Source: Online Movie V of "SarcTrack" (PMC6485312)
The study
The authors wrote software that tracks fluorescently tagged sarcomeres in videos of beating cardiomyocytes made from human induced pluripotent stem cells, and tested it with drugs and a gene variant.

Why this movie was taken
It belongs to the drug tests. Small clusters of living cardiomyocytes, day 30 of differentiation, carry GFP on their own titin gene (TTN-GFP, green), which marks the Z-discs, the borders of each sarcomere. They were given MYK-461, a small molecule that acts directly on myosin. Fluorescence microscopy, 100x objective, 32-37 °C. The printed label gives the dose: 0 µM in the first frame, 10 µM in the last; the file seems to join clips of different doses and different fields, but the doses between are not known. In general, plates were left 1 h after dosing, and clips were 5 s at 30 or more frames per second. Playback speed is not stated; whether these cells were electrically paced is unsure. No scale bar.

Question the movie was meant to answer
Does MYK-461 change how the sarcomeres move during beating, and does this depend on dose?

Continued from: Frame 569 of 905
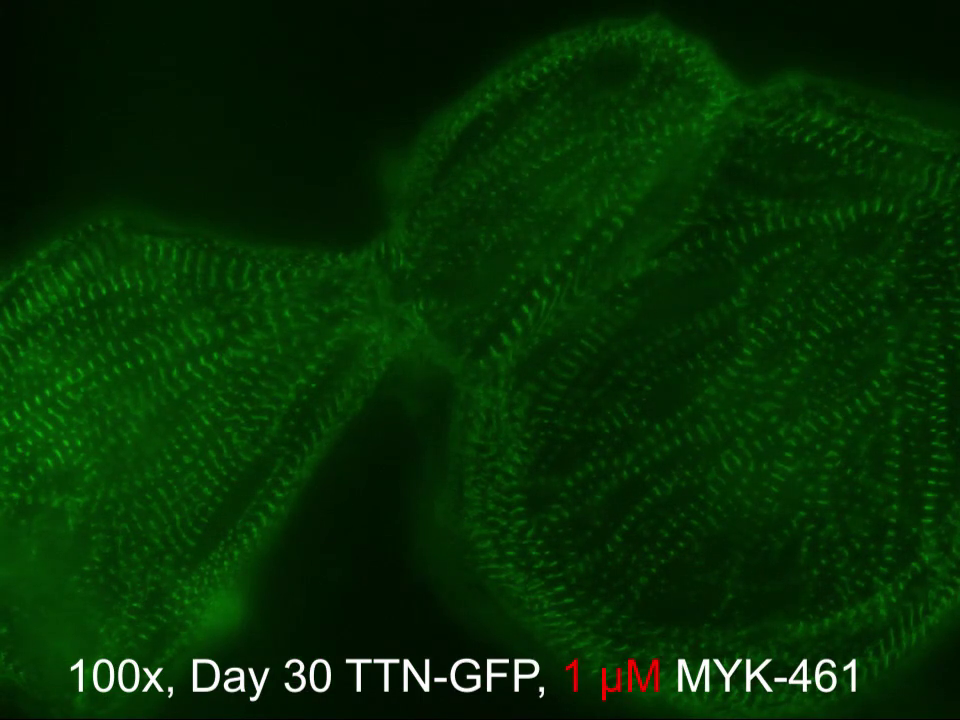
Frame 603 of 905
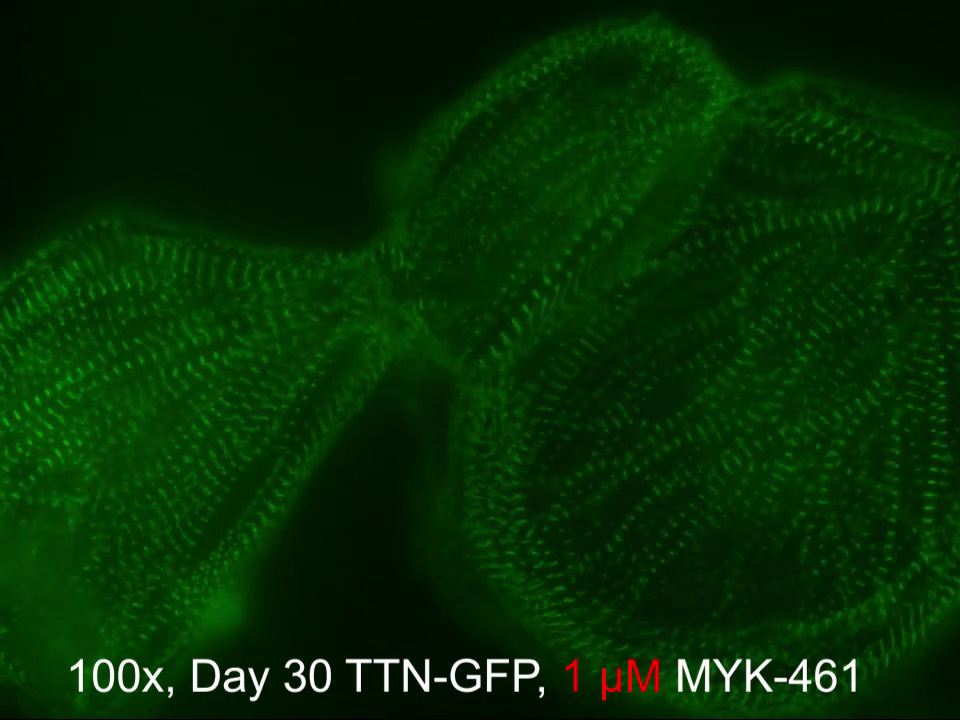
The cardiomyocytes at 1 µM MYK-461 give a third small twitch, beginning near frame 571, greatest near 581 and over by about 590. It repeats the sequence seen before: the broad end of the tapered cell shifts first, then the converging myofibrils near the narrow contact are drawn back toward the cell body by about a tenth of a sarcomere or a little more. Myofibrils at the margins of the neighbouring cells shift slightly, while most of the large rounded cell stays put.

The repeated order suggests that some regions of the tapered cell shorten before others, with the later pull at the contact coming either from local shortening or from slack being taken up. With so few heads available, these small regional differences may show more than they would in a strong beat.

The interval since the last peak, about 58 frames, matches the one before, so the cells probably keep firing regularly while the motor responds weakly. After the twitch the contact returns and shows no slow creep, so passive and adhesive forces across it appear balanced.

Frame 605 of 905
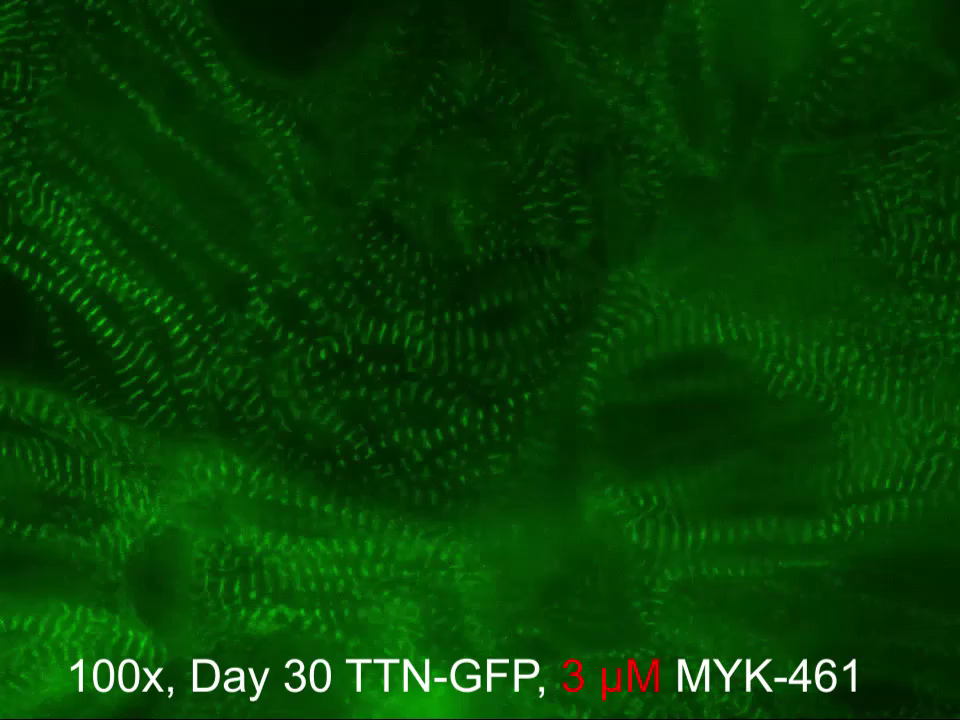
These are different cardiomyocytes, now at 3 µM MYK-461, so the new layout is not a response unfolding in the 1 µM cells, which were still twitching faintly. The sarcomeres remain assembled: TTN-GFP Z-discs repeat along long parallel myofibrils on one side of the field, curve through the central cell, and skirt a dark area in its neighbour that is crossed by faint striated strands and so is probably thin or poor in myofibrils. Some blocky Z-discs again probably reflect encoding at the cut.

Even with most myosin heads probably held off, Z-disc crosslinks, titin and the thick filaments can keep sarcomeres in order. In other work, sarcomere assembly depends partly on myosin force, but an exposure of probably about an hour should be too short for much remodelling.

These cells are nearly confluent, so a neighbour's pull could move myofibrils that are not shortening themselves. Z-discs closing on one another, rather than moving together, would therefore reveal residual motor activity. Contraction cannot yet be judged.

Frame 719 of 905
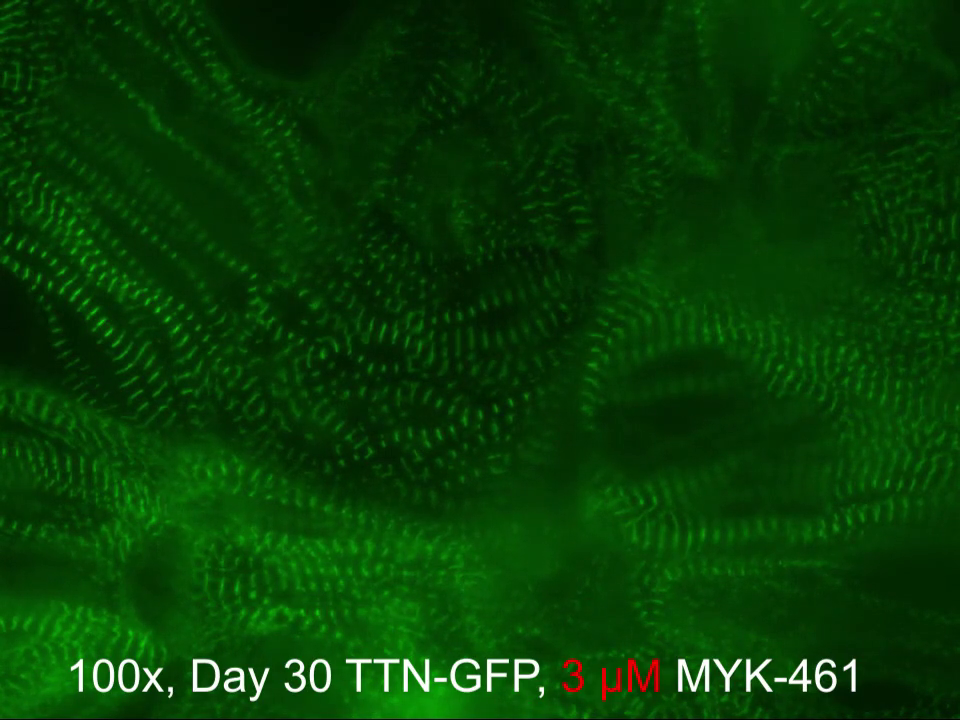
The cardiomyocytes at 3 µM MYK-461 retain a barely visible twitch, and it belongs mainly to one cell. Peaking near frames 633 and 701, the curved bundles of the central cell move toward each other from both sides by about a tenth of a sarcomere, then drift back over roughly 15 to 20 frames. Their opposed movement means these sarcomeres are probably still shortening slightly and not just being dragged. The current frame follows the second twitch and is at rest.

Nearly everything else stays almost still. The arching and straight Z-disc rows around the dark area, and the long parallel myofibrils on the other side, mostly move by less than a few hundredths of a sarcomere, so averaged over the field the excursion is only about 2%. In nearly confluent cells even a small pull should tug neighbours, and here it is too weak to carry far.

The motion is smaller again than at 1 µM, continuing the graded decline, while the interval of about 68 frames stays within the earlier range. Probably the cells still fire and calcium still rises, but only a small fraction of heads can engage actin. Why the central cell keeps the most movement is unclear; its curved, unaligned bundles may simply be less restrained, or it may respond less to the drug.

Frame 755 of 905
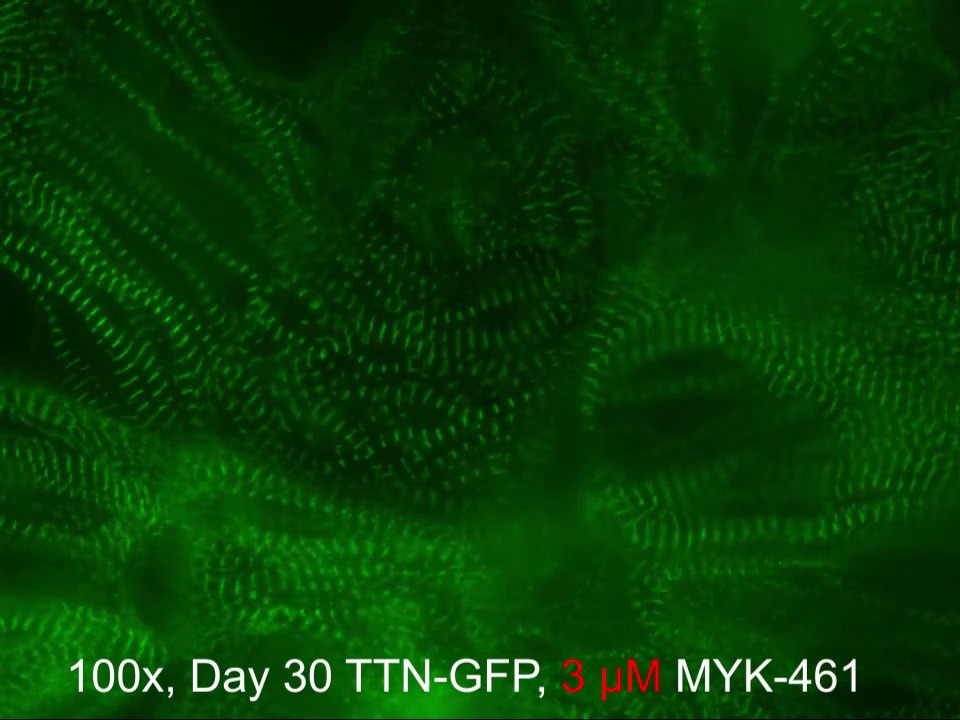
The cardiomyocytes at 3 µM MYK-461 are in a pause between twitches. The curved bundles of the central cell, which carried the last faint contraction, keep their resting layout throughout, and the arching and straight Z-disc rows in the cell with the large dark area keep their spacing. The silence lasts fewer frames than separated the two earlier twitches, so it is best read as diastole at a slow rhythm and is not itself evidence that the motor has stopped. The drug's effect shows in how small those twitches were.

Faint striated strands cross the dark area, so it is probably a thin or myofibril-poor part of the cell, or a nucleus with myofibrils passing over or under it. Those slender strands neither buckle nor bow, which suggests steady passive tension from titin and their attachments.

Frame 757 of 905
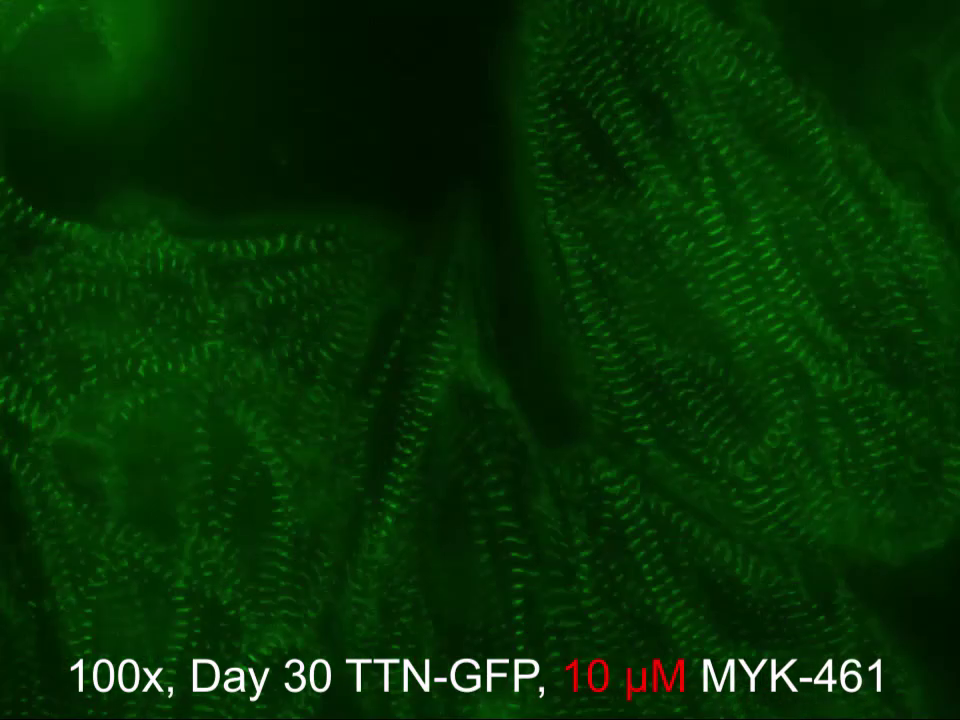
These are different cardiomyocytes again, now at 10 µM MYK-461, so the new layout is not a response unfolding in the 3 µM cells, which kept a barely visible twitch. Even at the highest dose the sarcomeres remain assembled. TTN-GFP Z-discs repeat along the many near-parallel myofibrils of the large elongated cell, along the straight free margin of its neighbour, and up a slender bundle converging on a tapered tip between them. The dimmer titin signal need not mean titin loss: this field is less crowded, and exposure may differ.

This dose is far above the range that half-inhibits cardiac myosin ATPase in other work, so most heads should be held off and I would expect almost no shortening. The layout makes a good test: the large cell's aligned myofibrils should add their shortening along one axis, and its long edge faces a cell-free gap with no neighbour to restrain it. Contraction cannot yet be judged.

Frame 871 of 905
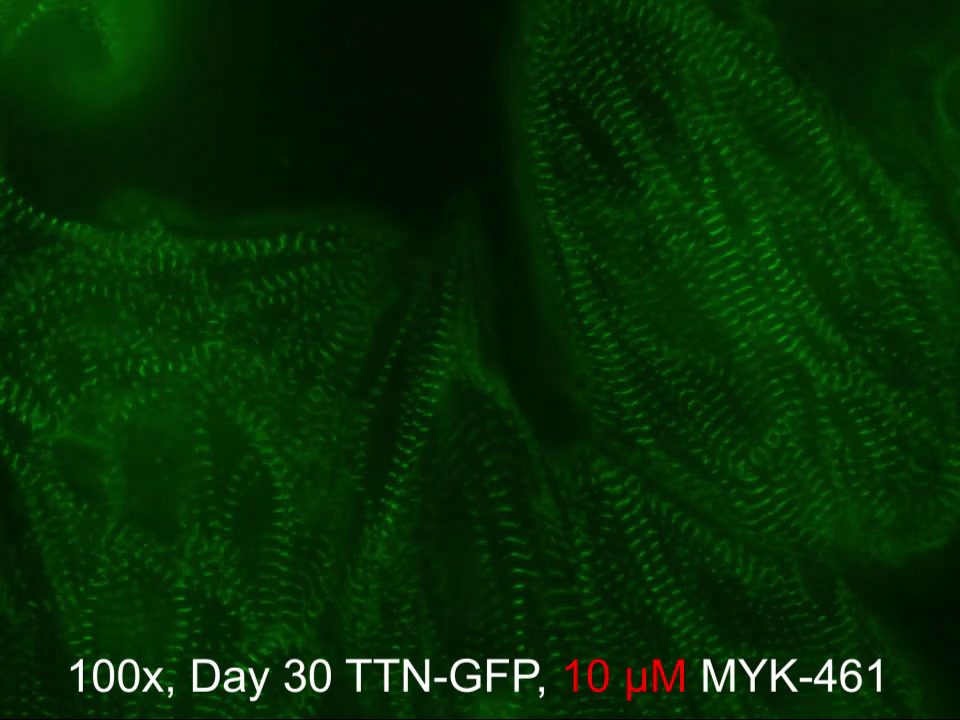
The cardiomyocytes at 10 µM MYK-461 hold still, with no contraction anywhere in the interval. It spans about 114 frames, longer than any gap between beats at the lower doses, so at least one beat would be expected. A twitch even half the size of the faint one at 3 µM should have stood out. The large elongated cell keeps its length and its long edge beside the cell-free gap, although its aligned myofibrils should make even modest shortening add up. The Z-disc row along its neighbour's straight free margin keeps its spacing, and the slender bundle does not pull on its tapered tip. The only movement is a slow shift of the whole field by a few hundredths of a sarcomere, as stage drift would give.

With no neighbour restraining these edges, tethering by other cells is a poor explanation for the stillness. Motion has fallen step by step from 0 through 0.1, 0.3, 1 and 3 µM and now drops below what can be seen. Probably too few myosin heads engage actin even if calcium still rises. Absent excitation in these particular cells, or effects beyond cardiac myosin at so high a dose, remain possible. The Z-discs stay ordered, so loss of motion still does not come with visible sarcomere breakdown.

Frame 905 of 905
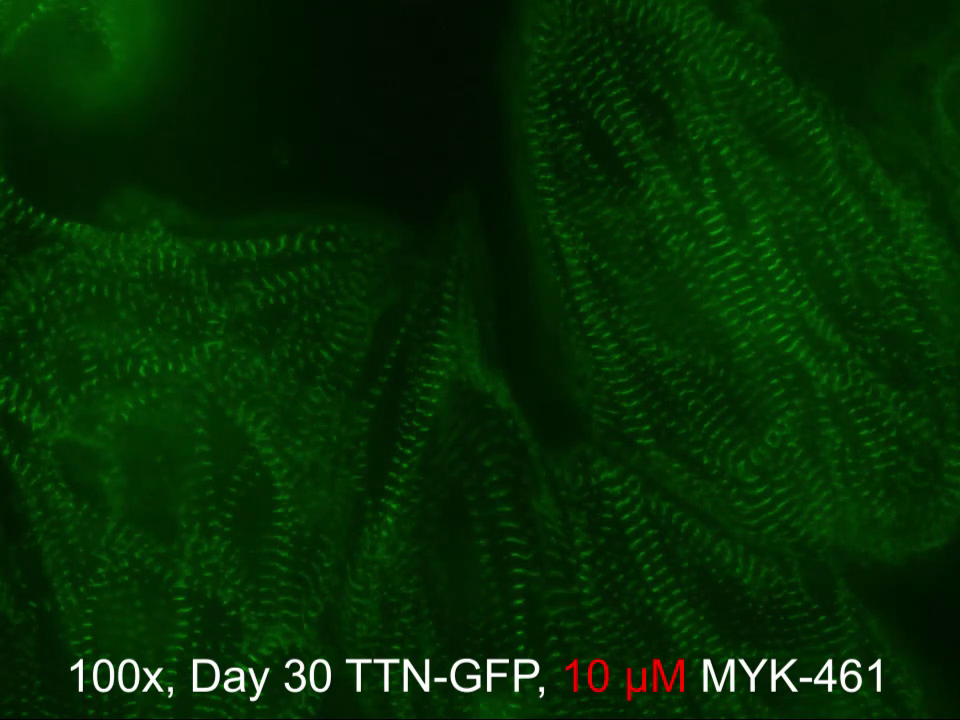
The cardiomyocytes at 10 µM MYK-461 end the movie mechanically quiet. Along the free margin of the cell beside the gap, the wide Z-discs keep their order and spacing, and the crossing myofibrils beneath neither crowd together nor slide past one another. The large elongated cell also holds its length. With this stretch, the clip runs about 150 frames without a contraction, whereas every lower dose gave two or three beats in the same length of clip.

Across the movie, Z-disc excursion therefore shrinks with each dose: on average about 30% of a sarcomere at 0 µM, 18% at 0.1, 11% at 0.3, 4% at 1, 2% at 3, and none detected at 10 µM. Beat intervals vary between about 54 and 80 frames with no steady lengthening, and sarcomeres stay assembled throughout. That fits myosin heads being progressively held off actin, so the same trigger produces less and less shortening without dismantling the myofibrils. In human ventricular myofibrils, maximal force fell to about 80%, 40% and 17% at 0.1, 0.5 and 1 µM, reversibly (PMC8077167), close to the trend here. It remains an inference: each dose shows different cells, and neither calcium nor force is reported. A calcium signal that kept cycling in the still cells would separate motor inhibition from lost excitation, and motion returning after washout would argue against lasting damage.

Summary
These human cardiomyocytes shorten when calcium exposes actin and myosin heads draw TTN-GFP-marked Z-discs together; titin and attachments help restore length. Times are frame numbers. Each dose lasts about 150 frames, which would fit a 5 s clip at 30 frames per second, and shows different cells.

Every dose except the highest beats. At 0 µM (1–151), beats peak near 41 and 117; at 0.1 µM (153–301), near 211 and 291; at 0.3 µM (303–453), near 319, 373 and 429; at 1 µM (455–603), near 463, 523 and 581; at 3 µM (605–755), near 633 and 701. At 10 µM (757–905) there is no contraction. What changes is size: average Z-disc travel falls from about 30% of a sarcomere to 18, 11, 4 and 2%, then to nothing detectable. Z-discs stay ordered at every dose. MYK-461 is known to hold cardiac myosin heads off actin, so the likeliest account is that each excitation produces less and less shortening while the myofibrils stay assembled. Calcium was not reported, so continued excitation is inferred from the regular beats up to 3 µM and only assumed at 10 µM.

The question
For these cells the movie answers yes: sarcomere motion falls with dose, and the fall is graded from 0.1 to 10 µM, with no sudden stop. Half of the motion is lost between 0.1 and 0.3 µM, and about an eighth remains at 1 µM. That lies close to other work in human ventricular myofibrils, where force was half-inhibited at about 0.6 µM and about a sixth was left at 1 µM (PMC8077167). Beat frequency shows no such trend: peaks are 76, 80, 55, 59 and 68 frames apart from 0 to 3 µM. At 10 µM a twitch half as large as at 3 µM should have been seen. Travel depends on cell layout as well as on sarcomere shortening. Shortening itself was clear at 0 µM (typically about 4%), local at 0.1 and 0.3 µM, and near the limit of measurement above that. One field per dose, different cells, uncertain pacing and no calcium signal prevent proof that the drug alone caused the decline.

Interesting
1. Free margins often carry wide, in-register Z-discs, while interiors hold thinner, crossing myofibrils (frames 1, 455, 905). Edge tension may align and merge myofibrils. The pattern is clear, the cause a guess. Test: grow cells on patterned shapes or cut an edge by laser, then follow Z-disc width and alignment.

2. Weakly beating and still cells keep taut, inward-curving edges and tapered tips (455–603, 757–905). Adhesions, passive titin and non-muscle myosin may hold shape without strong beating. I am fairly sure the shape holds within clips, unsure of the mechanism. Test: measure traction in MYK-461 before and after blocking non-muscle myosin II or its activator ROCK.

3. Residual motion is uneven but repeatable. At 1 µM the broad end of the tapered cell moves first and its narrow contact is pulled about 8 frames later, in each of three twitches; at 3 µM one central cell carries most of the movement (633, 701). Regions may differ in excitation time, in restraint or in drug response. I am confident of the pattern, not of the cause. Test: image calcium and Z-disc spacing together in the same cells before dosing, at each dose and after washout.

